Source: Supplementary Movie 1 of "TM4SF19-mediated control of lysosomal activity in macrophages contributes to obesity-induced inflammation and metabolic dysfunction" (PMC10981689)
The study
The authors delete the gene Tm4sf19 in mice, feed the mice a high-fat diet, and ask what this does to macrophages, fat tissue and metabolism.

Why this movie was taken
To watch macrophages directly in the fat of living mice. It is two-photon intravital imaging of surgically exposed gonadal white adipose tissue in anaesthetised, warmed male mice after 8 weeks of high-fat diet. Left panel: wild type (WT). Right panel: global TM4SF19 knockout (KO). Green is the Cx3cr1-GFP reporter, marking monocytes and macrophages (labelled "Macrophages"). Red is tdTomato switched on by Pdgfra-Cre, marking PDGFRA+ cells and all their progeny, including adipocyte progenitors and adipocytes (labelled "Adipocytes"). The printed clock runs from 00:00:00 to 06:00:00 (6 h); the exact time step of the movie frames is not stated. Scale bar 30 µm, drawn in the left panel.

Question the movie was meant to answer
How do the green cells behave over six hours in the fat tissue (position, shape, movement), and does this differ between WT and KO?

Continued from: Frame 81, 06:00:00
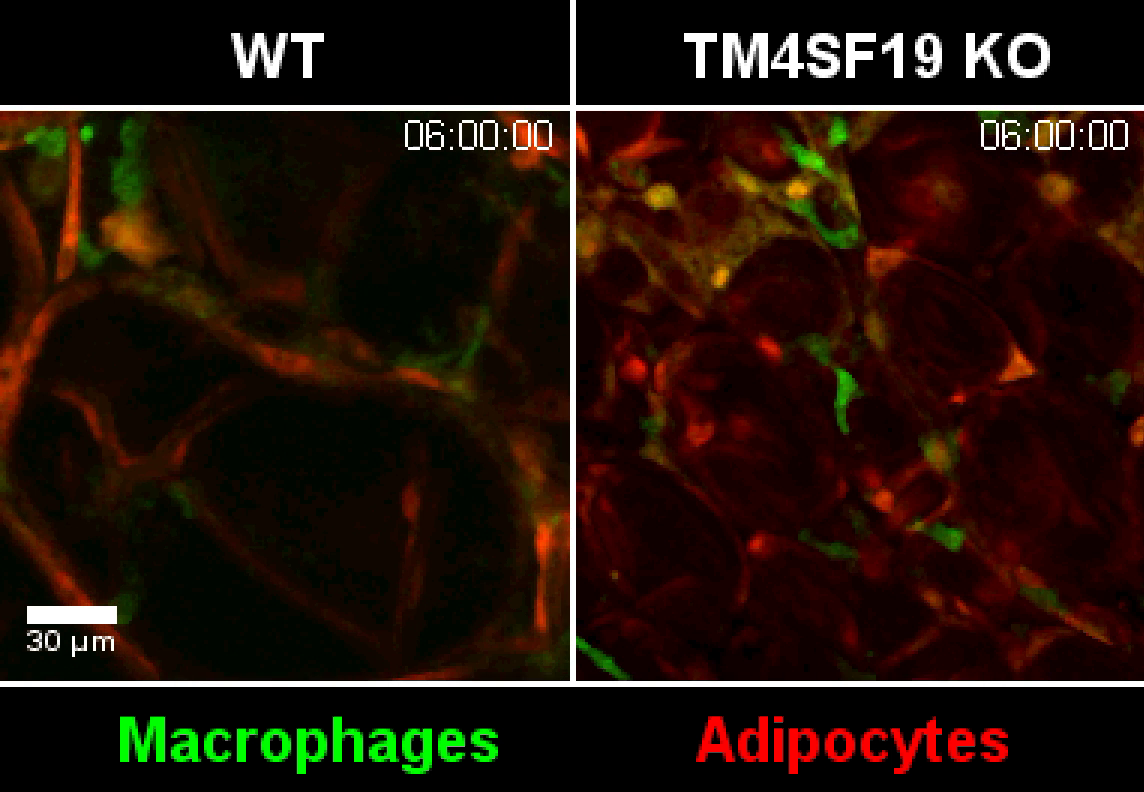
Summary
In obese fat, Cx3cr1-GFP macrophages and monocytes work in narrow stroma between lipid-filled adipocytes, whose tdTomato-labelled rims stay largely in place. Cells either anchor and probe or crawl through gaps, probably using actin protrusion and actomyosin contraction, and some switch between the two. Their 2-5 µm/min is slower than monocytes patrolling inside vessels elsewhere (about 9-36 µm/min, PMC5742122), which favours crawling in tissue.

In WT, an isolated macrophage over a large adipocyte extended a process by 00:30; body and process together reached about 50 µm at 04:12, beside a thin tdTomato-labelled line, then faded, probably with depth. A compact cell patrolled one adipocyte border and the adjoining seam from about 01:00, retraced its route by 02:36, rested at the border's far end, and probably approached a settled GFP cluster again at 04:06-04:12 before withdrawing. That cluster and its arm stayed throughout.

In KO, GFP cells were few and dim at first. Several then crawled beside the branching strand or in from the field's edges at 02:00-02:36, others gathered over an adipocyte at 02:18-03:06, then partly dispersed. From 03:30 to 06:00, several bright cells crawled, paused and reshaped, one repeatedly approaching a tdTomato-bright body. No complete crown formed in either genotype; in explants, crowns took about 24-48 hours (PMC8179930), so six hours may be too short.

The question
The movie partly answers it. WT cells mostly probe in place, with travel by a minority (00:54-03:00, 04:00-04:24). KO cells also probe, but more visibly relocate, especially at 02:00-02:48, 03:30-04:36 and 05:36-06:00. GFP outlines in successive frames overlap by about 0.7 in WT and 0.65 in KO before 01:48, then by about 0.57 in WT and 0.35 in KO, so KO cells hold their places less. Peak speeds are similar, about 4 µm/min in WT and 5 in KO.

The direction agrees with the claim on the movie's opening card that the knockout enhances migration, but the difference is only suggestive. Each genotype has one field, KO cells are smaller and brighter against background, focus or display changes several times, and identities between frames are inferred. The movie cannot show whether TM4SF19 loss causes the difference.

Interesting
1. GFP cells accumulate in the KO field, from few at 00:00 to many by 03:24 and still several at 06:00, while WT GFP brightens until about 01:42 and then fades. This could be recruitment, perhaps provoked by surgery or imaging, or depth drift. Some KO cells visibly enter from the edges (02:00-02:30), but KO brightness also resets at 01:54, 03:00, 04:18 and 05:36. Confidence in the increase is high, in recruitment low to moderate. Z-stacks with a vessel dye, transferred labelled monocytes and reduced-exposure controls would separate these.

2. A WT macrophage keeps its body in place while maintaining a thin process for hours. It may survey an adipocyte's surface, follow a stromal edge or exchange lipid. Confidence in the process is fairly high, in its function low. Three-dimensional imaging with membrane and lipid dyes, plus actin inhibition, would test this.

3. A KO cell repeatedly extends toward a tdTomato-bright body, retracts, then leaves (05:12-06:00). This may be macrophage-progenitor signalling or chance search. Confidence in the repeated approach is moderate, in specific contact low. Progenitor and adipocyte markers, contact durations compared with randomised tracks, and WT controls would help.

